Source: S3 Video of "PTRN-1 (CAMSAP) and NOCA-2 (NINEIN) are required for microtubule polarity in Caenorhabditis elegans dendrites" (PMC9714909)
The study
The authors use the PVD neuron of living C. elegans to ask how dendrites set up and keep their microtubule orientation. They compare mutants and film tagged proteins while the anterior dendrite grows out. One of the proteins is NOCA-2, a worm homologue of mammalian NINEIN.

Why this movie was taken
To see the NOCA-2 protein itself in a developing neuron. GFP was inserted by CRISPR at the C-terminal end of the worm's own noca-2 gene, so green reports endogenous NOCA-2 in all cells that make it, not only PVD. Magenta is a fill of the PVD neuron. The paper notes that gut granules autofluoresce and can appear as bright puncta in such images. Single panel, spinning-disk confocal, anaesthetised larva (L2-L3 stage was used for developing PVD). The clock is min:sec, from 00:00 to 01:00 over 61 frames, about 1 s apart. No scale bar. The caption does not explain the white arrow.

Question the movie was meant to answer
Where, if anywhere, is NOCA-2::GFP found in the distal part of the developing anterior dendrite, and how does its signal behave over time?

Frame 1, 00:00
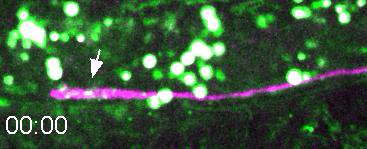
The PVD neuron is extending its anterior dendrite through a living larva, and the dendrite's blunt distal end lies in view, with the shaft running back toward a cell body outside the field. In worm dendrites, most microtubules point their minus ends away from the soma. Earlier work on growing PVD found a microtubule-organizing center near the advancing tip, where γ-tubulin associated with RAB-11 endosomes nucleates microtubules and kinesin and dynein move the endosomes. Mammalian NINEIN binds both γ-tubulin complexes and dynein, so NOCA-2 is a plausible partner in localizing or anchoring this machinery. The movie tests whether endogenous NOCA-2 gathers there and whether it moves.

At this moment the last stretch of dendrite is noticeably thicker than the shaft behind it, probably because growing distal cytoplasm is packed with membrane and organelles. Within that stretch, NOCA-2::GFP overlaps the neuron's fill in a compact patch beneath the arrow, with smaller spots nearer the tip, so the signal looks concentrated rather than evenly spread. The large, saturated round bodies, including those touching the shaft further back, are most likely autofluorescent gut granules. Because NOCA-2 is tagged in every cell that makes it, and granules can overlie the dendrite, a single frame cannot prove that the patch is inside PVD; movement confined to the dendrite would strengthen that case.

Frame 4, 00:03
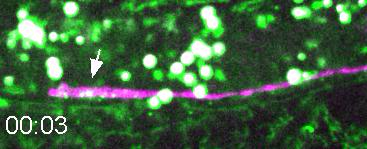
The distal dendrite keeps its main NOCA-2::GFP patch in place over these three seconds. The patch stays beneath the arrow in every frame and looks somewhat longer at 00:03, though that is close to frame-to-frame flicker. Such persistence suits a cluster held on a structure, perhaps endosomes or microtubules, better than freely diffusing protein, but an overlying granule could also stay still.

Fainter spots within the thick stretch are less constant. One is distinct shaftward of the patch at 00:02, but its neighbours change from frame to frame. They could be small NOCA-2-bearing carriers moving or passing through focus, and at this sampling I cannot link them into a track or give them a direction. Another group lies just behind the tip, where the membrane bulges to one side, so some NOCA-2 may sit close to the leading end as well.

The dendrite tip edges forward by about a sixth of the dendrite's width while the nearby gut granules stay almost still. A shift this small is close to the frame-to-frame flicker of the dendrite's faint end, so growth would need longer to show.

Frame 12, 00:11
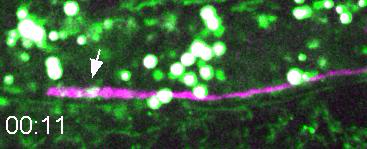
The distal dendrite holds its NOCA-2::GFP cluster at the same site while the cluster itself rearranges. The signal beneath the arrow is compact at 00:04, drawn out obliquely at 00:06, and compact again at 00:07 with a separate spot just shaftward. By 00:10 it is broken into several spots reaching toward the tip, and at 00:11 it lies as a streak near one edge of the shaft. Nearby gut granules keep their round outlines throughout, so a single overlying granule is now a poor explanation. A group of small NOCA-2-bearing structures shuffling within the dendrite fits better. These could be endosomes pulled both ways by motors, which would jostle without net travel, although no endosome marker is shown and focus shifts may contribute. The shaftward spot holds its place from 00:07 to 00:09, is weaker at 00:10 and is lost at 00:11; I cannot tell whether it joined the cluster.

The bulge beside the tip shrinks from about 00:05 and is nearly flat by 00:09–00:11, and the NOCA-2 spots near it become weaker, suggesting that a small side protrusion is drawn back into the dendrite. The tip edge has meanwhile crept forward by about a quarter of the dendrite's width since 00:00, with the granules still. Local remodelling of the leading end would explain both changes.

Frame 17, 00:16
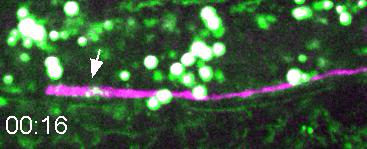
The distal dendrite keeps its NOCA-2::GFP cluster a short way behind the tip while the cluster goes through another round of reshaping. The streak of 00:11 divides at 00:12, then gives way to a bright, compact spot beneath the arrow by 00:13–00:14, with weaker spots toward the tip. At 00:16 the signal is again a loose group of several small spots, now reaching slightly further shaftward. The nearby gut granules shift slightly together, tipward if anything, so tissue drift does not explain that shaftward spread.

This alternation suggests several NOCA-2-bearing structures that gather and separate within a confined region, probably tethered or pulled by opposing motors, though movement through focus could make spots merge or vanish. The spots nearest the tip are weaker at 00:16, but they cannot be followed into the main group.

The tip has moved forward by roughly a third of the dendrite's width since 00:00, more than the granules shift, and its end is smooth where the side bulge was. This is a small real change of the leading end, either extension or reshaping. The NOCA-2 cluster does not move with it, and if anything sits slightly shaftward, so the two are not locked together on this timescale.

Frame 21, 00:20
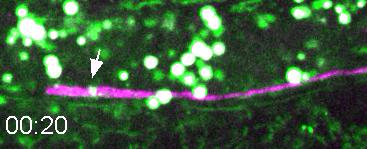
The distal dendrite gathers its NOCA-2::GFP back into one compact focus, another tight phase like those around 00:08 and 00:14. The loose group of 00:16, which reached shaftward, has already shrunk by 00:17. At 00:18 a single spot remains beneath the arrow; at 00:19 it has a lobe slanting tipward, and at 00:20 it is compact with a small companion just shaftward. The shift takes a second or two, fast enough for motor-driven movement of small carriers, and the signal keeps returning to nearly the same place. That suggests a preferred site, perhaps where endosomes are held among microtubule ends by opposing motors. However, the outer spots could have left focus instead of joining the main one, since I cannot follow any of them inward. Earlier work saw γ-tubulin in growing PVD alternate in the same way, tight during pauses and scattered while moving tipward (PMC7375809), so NOCA-2 may be on the same structure, here in a pause.

A faint spot at the dendrite's edge near the tip at 00:20 is too brief to interpret. The tip roughly holds the ground gained by 00:16, and the cluster has not followed it.

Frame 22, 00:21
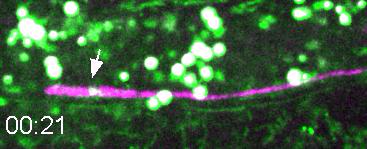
The distal dendrite keeps its NOCA-2::GFP focus at the same site, but the focus loosens slightly. The spot that was compact at 00:20 is now drawn out along the dendrite, with a short extension shaftward. This could be the start of another dispersal, with one carrier pulling away from the group, but a one-second change this small is close to flicker and needs the next frames to confirm it. The faint spot at the dendrite's edge near the tip is no longer distinct, so it was either brief or out of focus.

Far back on the shaft, the signal beside a large gut granule overlaps the dendrite a little differently. The granule and its neighbours have shifted slightly together, so this is most likely tissue movement changing how autofluorescent material overlies the neuron, not NOCA-2 travelling within it. The tip shows no measurable growth.

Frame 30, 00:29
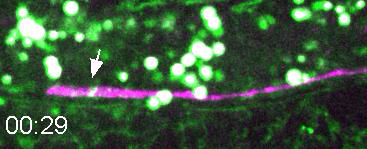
The distal dendrite scatters its NOCA-2::GFP widely for a moment, then regathers it at the same site. The loosening at 00:21 was real: at 00:22 the signal splits into adjoining spots, and at 00:23 it is spread as a piece beneath the arrow, an elongated one along the dendrite's edge tipward, and a string of spots reaching more than two dendrite widths shaftward. It does not become an exit, because by 00:24 one main spot dominates again with a smaller shaftward companion. The signal spreads both ways at 00:25, slants at 00:26, tightens at 00:28 and forms an oblique streak across much of the dendrite's width at 00:29.

Dispersal within about two seconds and recovery within one suit several small carriers released onto microtubules and drawn back by an opposing motor or a tether; neither is visible, and spots crossing the focal plane could add to it. In earlier work dynein re-clustered scattered γ-tubulin in this region (PMC7375809), a plausible parallel. The streak could be neighbouring carriers on different microtubules, or one elongated endosome, too small to resolve here. Weak signal also appears about two dendrite widths tipward by 00:29, without a traceable source.

Relative to the neighbouring granules, which drift slightly tipward, the tip has given back most of the ground it gained by 00:16, so that step did not last.

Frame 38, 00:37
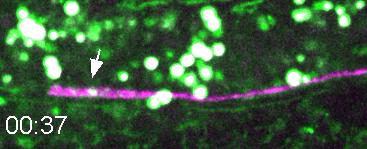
The distal dendrite lets its NOCA-2::GFP cluster make a brief trip shaftward and then recovers it at the usual site. The oblique streak of 00:29 weakens at 00:30, shares its signal with a shaftward spot at 00:31, re-forms as a bright focus at 00:32, and slants the opposite way at 00:33. At 00:34 and 00:35 the brightest spot lies nearly a dendrite width shaftward of the arrow. It is a chain of spots reaching back toward the arrow at 00:36, and one compact focus beneath it at 00:37.

Neighbouring gut granules hardly move during this trip, so the displacement occurs within the dendrite. Out and back within about four seconds fits carriers pulled alternately by opposing motors, or a loose tether. Carriers replacing one another through focus could look similar, because no single spot can be followed throughout, and a spot already stood at the shaftward site at 00:31.

A weaker spot stays about two dendrite widths tipward of the cluster in nearly every frame, brightest at 00:34–00:35. It holds its place while the main focus goes shaftward and back, so it behaves as a second holding site and not as part of that trip. The tip is blunter at 00:37 and very slightly drawn back.

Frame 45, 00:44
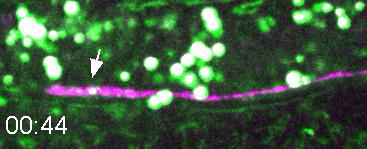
The distal dendrite keeps its NOCA-2::GFP cluster near the usual site through another cycle of loosening and gathering. The focus stays compact at 00:38, stretches along the dendrite at 00:39 and divides into two adjoining spots at 00:40. A single spot dominates again at 00:42, and by 00:44 it is back beneath the arrow. The excursion is smaller than the shaftward one at 00:34, which supports mobile carriers confined by a tether or opposing motors, although focus changes could still mimic splitting.

A small spot at the dendrite's edge, about three dendrite widths shaftward, stays in place from 00:40 to 00:43 and is lost at 00:44. It stands still while visible and no path links it to the cluster, so it gives no evidence of export; a carrier paused on the shaft would look like this. The tipward spot seen since about 00:30 is still present at 00:38 and 00:40, then fades.

The tip regains at 00:38–00:39 the position it held before its blunting at 00:37, and then its main body holds. Only its faint, tapered end reaches further forward, while the neighbouring granules barely move. This looks like recovery with a thin protrusion at most, and the cluster does not follow it.

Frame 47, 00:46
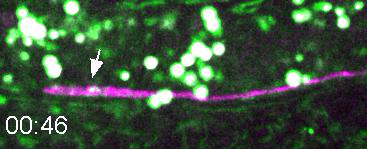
The distal dendrite holds its NOCA-2::GFP cluster at the usual site, but the cluster loosens again and moves across the dendrite's width. The focus is tight at 00:44 and 00:45, then by 00:46 it lies closer to the dendrite's edge on the arrow side, with a weaker companion just shaftward. The shift takes about one second and neighbouring granules hardly make it, so it probably reflects carriers moving within the dendrite, perhaps between neighbouring microtubules, or others coming into focus.

Weak signal also appears near the tip at 00:46, along the same edge. The small spot just tipward of the focus at 00:44 is weaker by 00:45 and cannot be followed to it, so this is not evidence of delivery to the tip.

The tip reaches forward at 00:46 by about a third of the dendrite's width beyond where it sat at 00:44, and the granules beside it do not share that step. It is a fast change for growth, so a thin end extending or coming into focus are both possible, and later frames must show whether it lasts.

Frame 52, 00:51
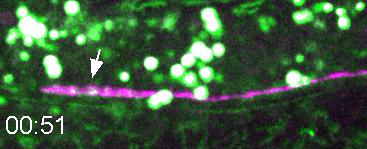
The distal dendrite spreads its NOCA-2::GFP over more sites during these five seconds, while its main focus dims and its tip pushes forward. At 00:47 the signal is a row of spots, one beneath the arrow, one shaftward and others toward the tip. The main focus then stays weak through 00:48–00:51, and the cluster's signal above its surroundings falls to about half of its 00:44 level or less. The tissue outside loses far less, so bleaching alone is a poor explanation; scattering of carriers and part of the dendrite leaving focus could both contribute, since the neuron's fill also weakens somewhat here. The spot roughly two dendrite widths tipward reappears at 00:48 and is clear again at 00:51 in nearly the same place. Its return suggests a site where NOCA-2-bearing structures pause, but I see no path between the two sites, so delivery toward the tip is only a guess.

The tip tapers and reaches a further quarter of the dendrite's width or so beyond its 00:46 position, while the adjacent gut granules stay nearly still. It has held and added to the step at 00:46 for five seconds, which is the best sign so far of real protrusion, though a thin end coming into focus could add to it. The main cluster has not shifted forward with it.

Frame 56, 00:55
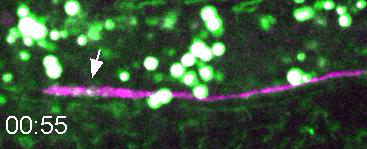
The distal dendrite gathers its NOCA-2::GFP into one tight focus, then loosens it again toward the tip. The signal sharpens beneath the arrow at 00:52, is still compact and bright at 00:53, and weakens at 00:54. By 00:55 the main spot lies about a quarter of a dendrite width tipward, while most neighbouring gut granules are still or nudged slightly shaftward, so tissue drift does not explain the shift. It probably reflects another short motor-driven displacement of carriers within the same confined region, although one carrier dimming as another comes into focus could look alike. The return of a bright focus at 00:52–00:53 also shows that the preceding dimming was not simply bleaching.

The weaker spot about two dendrite widths tipward is present throughout, clearest at 00:52 and 00:54. Two sites thus hold NOCA-2 side by side, but no spot can be followed from one to the other, so exchange stays unproven.

The tip holds until 00:53 and then draws back by up to a third of the dendrite's width at 00:55, a small part of it shared with the tissue. It still lies ahead of its 00:44 position, so the forward steps are only partly reversed.

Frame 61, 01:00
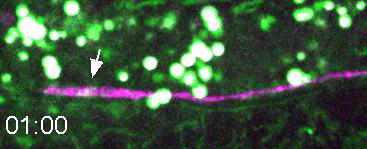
The distal dendrite ends the minute with its NOCA-2::GFP cluster still behind the tip, still rearranging, and now sitting slightly tipward. The signal condenses to one oblique focus at 00:56, divides at 00:57 between that focus and the site nearly two dendrite widths tipward, and scatters into several spots at 00:58. It gathers partly at 00:59 and forms a broader patch at 01:00. From 00:56 on the cluster stays a third to half a dendrite width tipward of its 00:53 place, further than the small shared granule shift explains, and it remains dimmer than in the first half of the minute. In earlier work γ-tubulin in growing PVD moved tipward in steps, scattering as it went (PMC7375809), and this could be the start of such a step, but a few seconds cannot show it.

The tip reaches forward at 00:57–00:58 and withdraws partly by 01:00. It still ends the minute about half a dendrite width ahead of its start relative to the granules, so it advances by reversible steps with a small net gain, or the thin end has come into focus.

Over the minute, NOCA-2 behaves as a confined, restless cluster in the distal dendrite. That fits mobile structures, perhaps the RAB-11 endosomes of the organizing center, held by opposing motors or a tether. Showing this would need endosome and γ-tubulin markers, and a longer movie would test whether the cluster follows growth.

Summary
The growing PVD dendrite keeps endogenous NOCA-2::GFP in a restless cluster inside its thickened distal stretch, about four to five dendrite widths behind the tip. The cluster lies beneath the arrow at 00:00, tightens and loosens every few seconds, and scatters most widely at 00:23, when spots reach over two dendrite widths shaftward before regathering within a second. It moves shaftward at 00:34–00:35, returns by 00:37, dims and spreads from about 00:47, and ends slightly tipward. A weaker second site about two dendrite widths tipward holds NOCA-2 for much of the second half. This probably reflects carriers pulled by opposing motors or loosely tethered. Earlier work found γ-tubulin on RAB-11 endosomes here, tight during pauses, scattered while kinesin-1 carries them tipward and re-clustered by dynein (PMC7375809). RAB-11 is not labelled here, but in the paper's companion movie the brightest NOCA-2 spots lie on RAB-11 signal and the most distal pair moves together.

The tip moves forward about a third of a dendrite width by 00:16, largely gives this back by about 00:29, and steps forward again from 00:46. It ends tapered, roughly half a dendrite width ahead of the granules' drift. This may be stepwise growth, shape change or focus; the cluster shifts tipward only after 00:53, and by less.

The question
The movie answers this partly. It shows NOCA-2::GFP in the distal dendrite, concentrated in a cluster behind the tip rather than at its extreme end, with weaker spots elsewhere in the thick stretch. The signal persists all minute while splitting, merging and shifting back and forth. Frames 00:00, 00:16, 00:23, 00:46 and 01:00 show the location; 00:32–00:37 show the best excursion and return. In the last quarter the cluster's signal is roughly halved while surrounding tissue loses about a tenth, so scattering or focus matters more than bleaching. Reshaping without matching granule movement argues against gut autofluorescence, but overlap in one focal plane cannot fully exclude signal from neighbouring tissue. One animal over one minute cannot identify the carriers, track single spots or show whether the cluster follows growth.

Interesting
1. The cluster makes rapid reversals but stays confined, suggesting balanced motors or a tether. I am fairly confident of the confinement, less so of real merging, because focus changes can mimic it. Faster volumetric imaging with RAB-11 and γ-tubulin markers, in kinesin and dynein mutants, would test this. In a companion movie RAB-11 still clusters in the dendrite of the noca-2 animal and is missing from the distal dendrite only in the ptrn-1;noca-2 animal, so NOCA-2 may share a tethering job with PTRN-1.

2. A weaker site sits about two dendrite widths tipward (00:30–00:40, then mostly 00:48–00:57). It could be a pause site or a second organizing centre. I am fairly confident that it is real, but not of its role, since no spot travels visibly between the sites. Photoconverting the main cluster would test exchange, and EBP-2 imaging would show whether microtubules start there.

3. Outside PVD, faint thread-like signal runs through surrounding tissue, including alongside the shaft, and keeps the same paths all minute. NOCA-2 might decorate microtubules in epidermis or muscle; its relative NOCA-1 helps build epidermal microtubule arrays (PMC4608005). The threads are visible, but their identity is uncertain and autofluorescence is possible. Untagged siblings and tissue-specific microtubule markers would decide, followed by tissue-specific NOCA-2 degradation to ask whether PVD needs its own supply.

